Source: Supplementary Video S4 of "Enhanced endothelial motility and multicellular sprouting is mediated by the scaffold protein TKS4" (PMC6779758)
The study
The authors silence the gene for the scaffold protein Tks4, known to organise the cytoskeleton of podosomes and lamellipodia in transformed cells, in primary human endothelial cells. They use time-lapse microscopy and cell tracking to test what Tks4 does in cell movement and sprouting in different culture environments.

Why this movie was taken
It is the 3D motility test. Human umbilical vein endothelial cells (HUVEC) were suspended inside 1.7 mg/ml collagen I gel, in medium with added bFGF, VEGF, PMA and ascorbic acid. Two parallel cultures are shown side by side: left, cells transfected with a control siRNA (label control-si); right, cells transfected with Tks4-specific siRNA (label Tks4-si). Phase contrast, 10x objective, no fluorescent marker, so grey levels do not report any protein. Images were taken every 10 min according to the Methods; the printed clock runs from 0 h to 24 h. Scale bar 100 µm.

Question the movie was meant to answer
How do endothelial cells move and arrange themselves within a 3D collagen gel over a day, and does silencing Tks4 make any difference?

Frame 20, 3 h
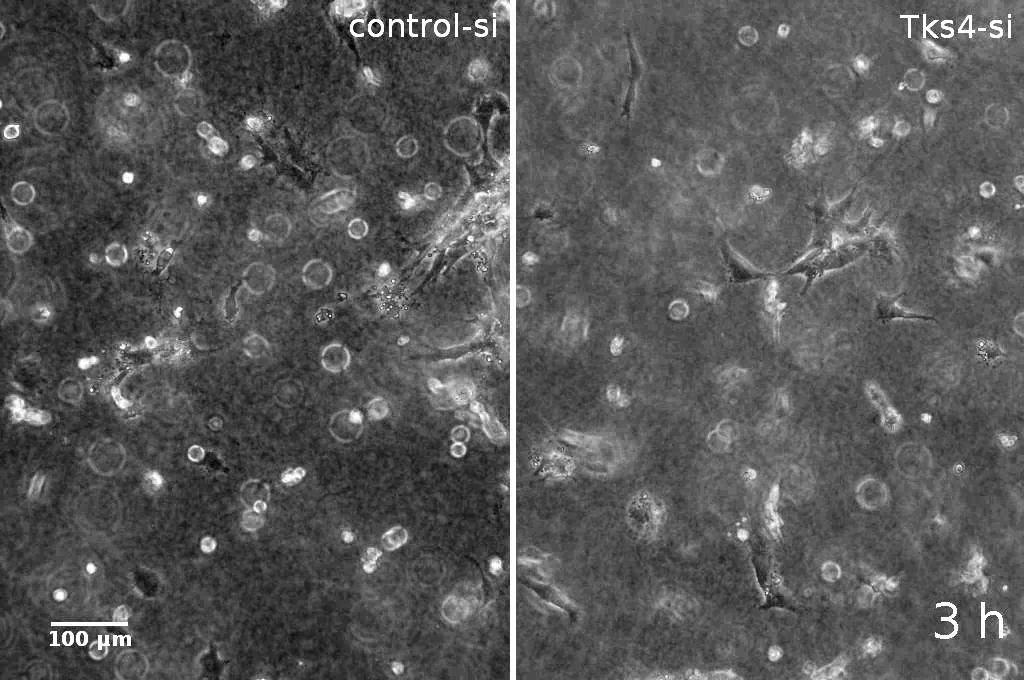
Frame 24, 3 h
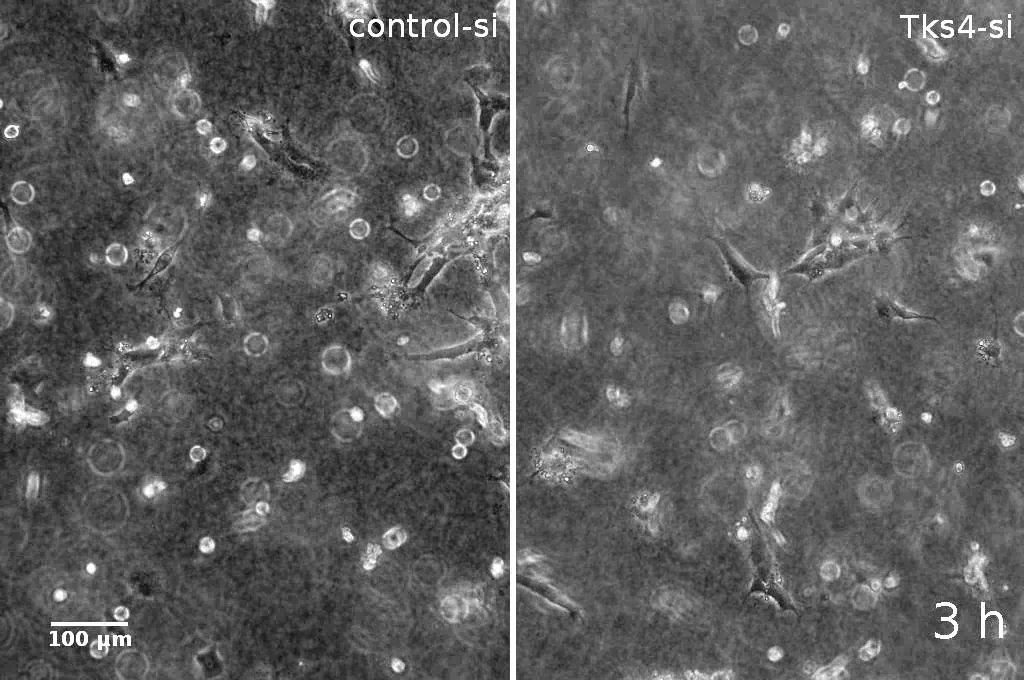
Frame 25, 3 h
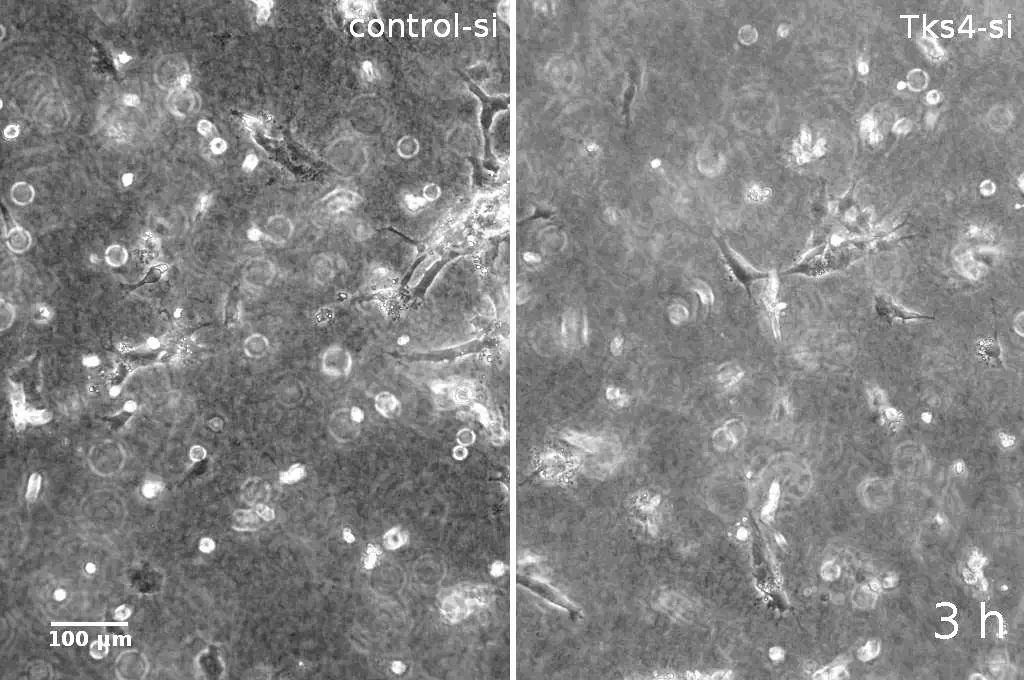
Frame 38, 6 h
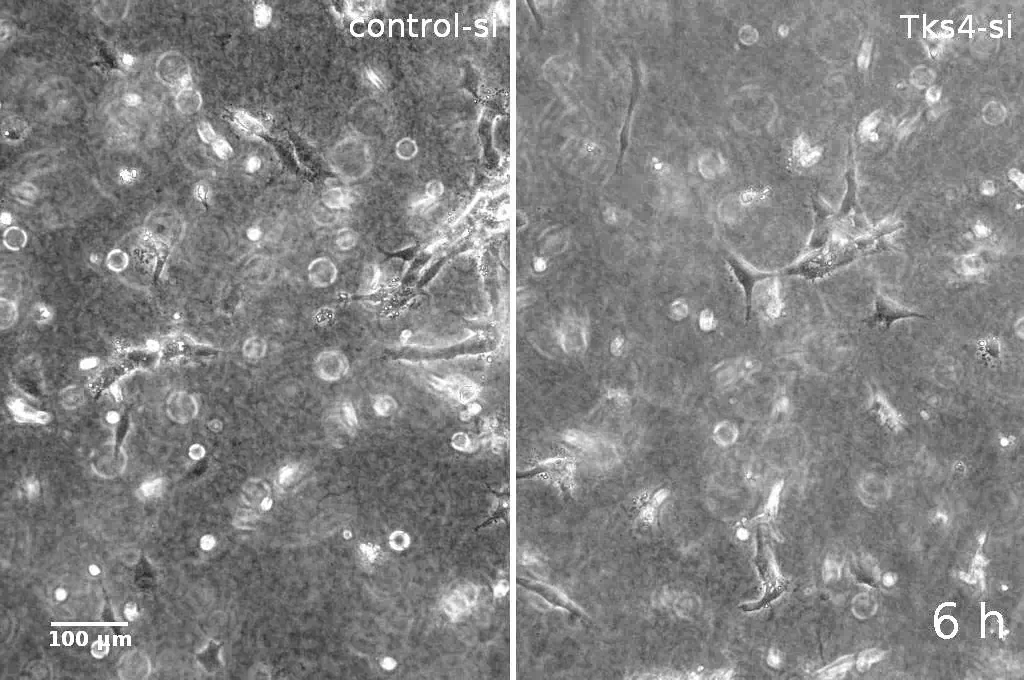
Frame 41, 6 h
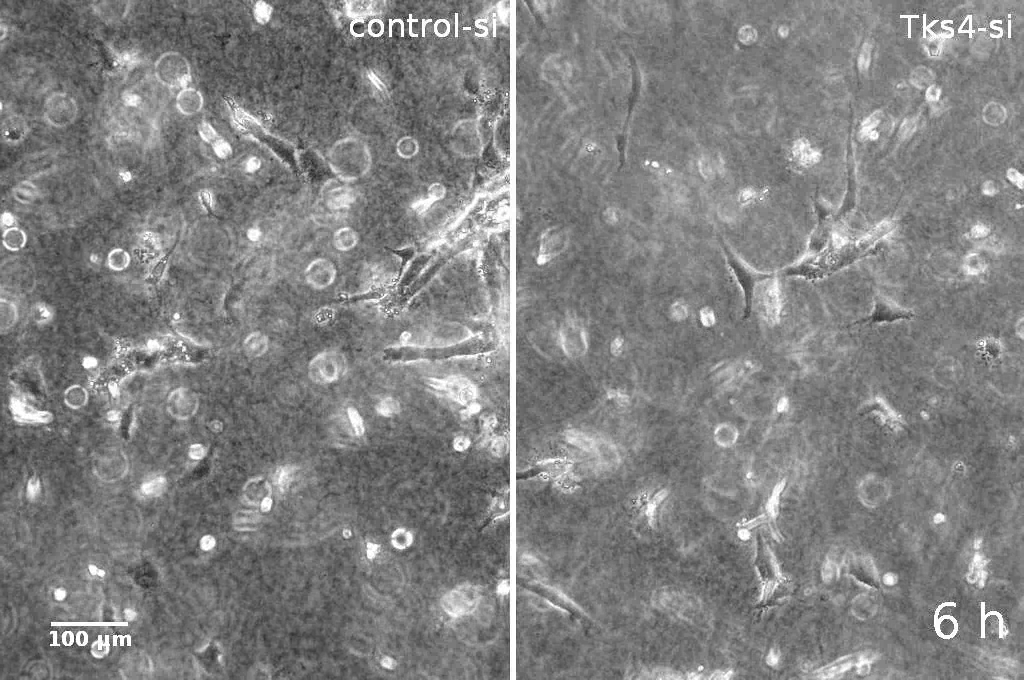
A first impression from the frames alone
The control sprout advances through a row of granular bodies, which lose their separate outlines as it passes. Seen: the strands first reach a large granular body (about frames 18-25). A fine process then points to two small granular bodies beyond it. The granules at the tip become fewer, and by about frame 77 a smooth strand occupies that place. The tip overtakes the next granular body at about frames 77-90, and it is no longer distinct by about frame 103. The notes treat these as separate events, but together they form one path. Inference: the leading cell may be drawn to, bind or engulf remains of dying cells, or may follow matrix already loosened by them. Endothelial cells are known to be able to take up apoptotic cells. The granular bodies could instead be live cells that spread and joined the strand, or shed blebs of the tip itself.

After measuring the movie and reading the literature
Vessel cell takes over debris in its path
In one case in one movie, the leading cell of a growing chain of human vessel cells reached a clump of granules that had lain still in the gel for about 13 hours and closed its outline over it within about two hours, after which the granules seemed to move along with the cell; whether the clump was a dead cell and was swallowed is untested.

Two things cannot be tested in this movie: whether the bodies are dead (no death dye) and whether the tip cell takes them inside (no z-stack). Attraction would need many encounters, and the little that could be tested does not support it.

A chain of endothelial cells in the control gel grows left and down from a border cluster and later meets another cell. Three granular bodies lie on its way. All 3 of 3 lose their separate outline as it passes. For 1 of 3 could granules be followed moving afterwards.

The largest, G0, is no inert remnant: a bright round body leaves it in frames 1-12 and its granules rearrange. Some specks at its edge remain to the end. The smallest, G1, is touched for about six hours and loses its pattern, but not cleanly: the match hovers near chance and rises to 0.46 at frame 88, above its 99% null.

G2 is the clear case. It stays within 1 pixel, with the same pattern, for over 70 frames. The tip slides along its lower side (frames 79-89) and the outline closes round it (90-94); the original pattern is at chance by frame 94. Granules followed from there keep still to frame 96, then shift about 12 µm toward the tip, while specks beside G0 move about 1 pixel. Those specks also returned unchanged after a process had passed. Against this, the tracking could have slid onto the cell's own granules; its match falls to 0.60 and no control track was run. A further body, touched by a cell, was not taken up, so contact alone does not clear them.

My best account for G2 is that the tip cell took in (45%) or bound and carried (20%) a remnant. Overlap in depth (15%), pushing aside (10%) and a live cell joining (8%) remain.

G2 lies 4 pixels from the straight line to the cell finally joined. Random segments meet two or more static bodies in 11% of draws, or 2.5% with a hand-picked set, chosen after the event. Only the detour to G1 speaks for attraction.

No repeat was found: 0 of 5 movies opened, 3 surveyed; a macrophage movie gave one positive control. Fig. 4, the supplement text and the parts of the paper read do not mention debris. HUVEC monolayers already engulf particles of 10-40 µm. What is left as new is the setting: one event, at one strand tip, in a 3D gel.

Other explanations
For the fate of G2 (shares add to 100% with the 65% above):
1. Optical overlap in another plane, 15%. For: one focal plane; the strand never leaves the site, so unmasking is untestable; the tracked granules could be the cell's own. Against: specks masked by a process returned unchanged (0.40 to 0.79) while granules at G2 shifted 9 px.
2. Debris pushed, compressed or dispersed outside the cell, 10%. For: granularity peaks on contact, about f84. Against: outline continuous round the granules at f95-103.
3. A live cell that spreads and joins, 8%. For: it becomes part of the outline. Against: no protrusion or change for over 70 frames; the outline comes from the tip. This stays plausible for G0.
4. Blebs or shed granules of the strand, 2% for G1 and G2, which are there from frame 1; likely for part of G0's specks.
Separately, for direction: tension or matrix alignment with the opposite cell, bodies on the line by coincidence, about 70%. For: final joining, 4 px distance. Against: the process first goes to G1, 16 px off the line, and stays about 6 h. Matrix alignment itself was not measured.

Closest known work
Nearest, opened: PMC7671188. HUVEC monolayers take up 15 µm microspheres and 10-40 µm fibrin clots within hours, with live imaging and intracellular retention. Same: cell type, particle size, time scale. Differs: 2D monolayer, added particles, actin label and z-stacks. Left as new: only the setting, one event at the tip of an advancing strand in collagen gel with a granular body already there.
PMC4859537 (opened): HUVEC take up bacteria and 2 µm beads; cites uptake of apoptotic particles by liver endothelium. 2D, small cargo.
PMC5712531 (opened): review; endothelial cells as non-professional phagocytes. No sprouting.
PMC6031709 (abstract only): endothelial apoptosis in zebrafish vessel pruning.
PMC4763258 (abstract only): tip-cell and matrix mechanics; no debris.
No paper with this setting found in 8 searches, which is weak evidence of absence.

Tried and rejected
Fixed-window granularity: ambiguous, since cells bring their own granules (G2 window 483 to 316-390; G1 window 271 early, 245 at f100, then 452 at f148). A 12 px search gave false matches after loss; replaced by a 4 px search with a null. First survey returned nothing; rerun lighter. Six other main-movie survey sites inspected: a rounded-cell group, a defocused ring, a bright body lost early, a Tks4-si cell patch, a speck visible to the end, a cell by the clock; 0 of 6 is a granular body taken over. Chance test uses a post hoc path and mixed static bodies. Not run: control tracking of a cell's own granules; Tks4-si against control comparison (no comparable encounter identified).

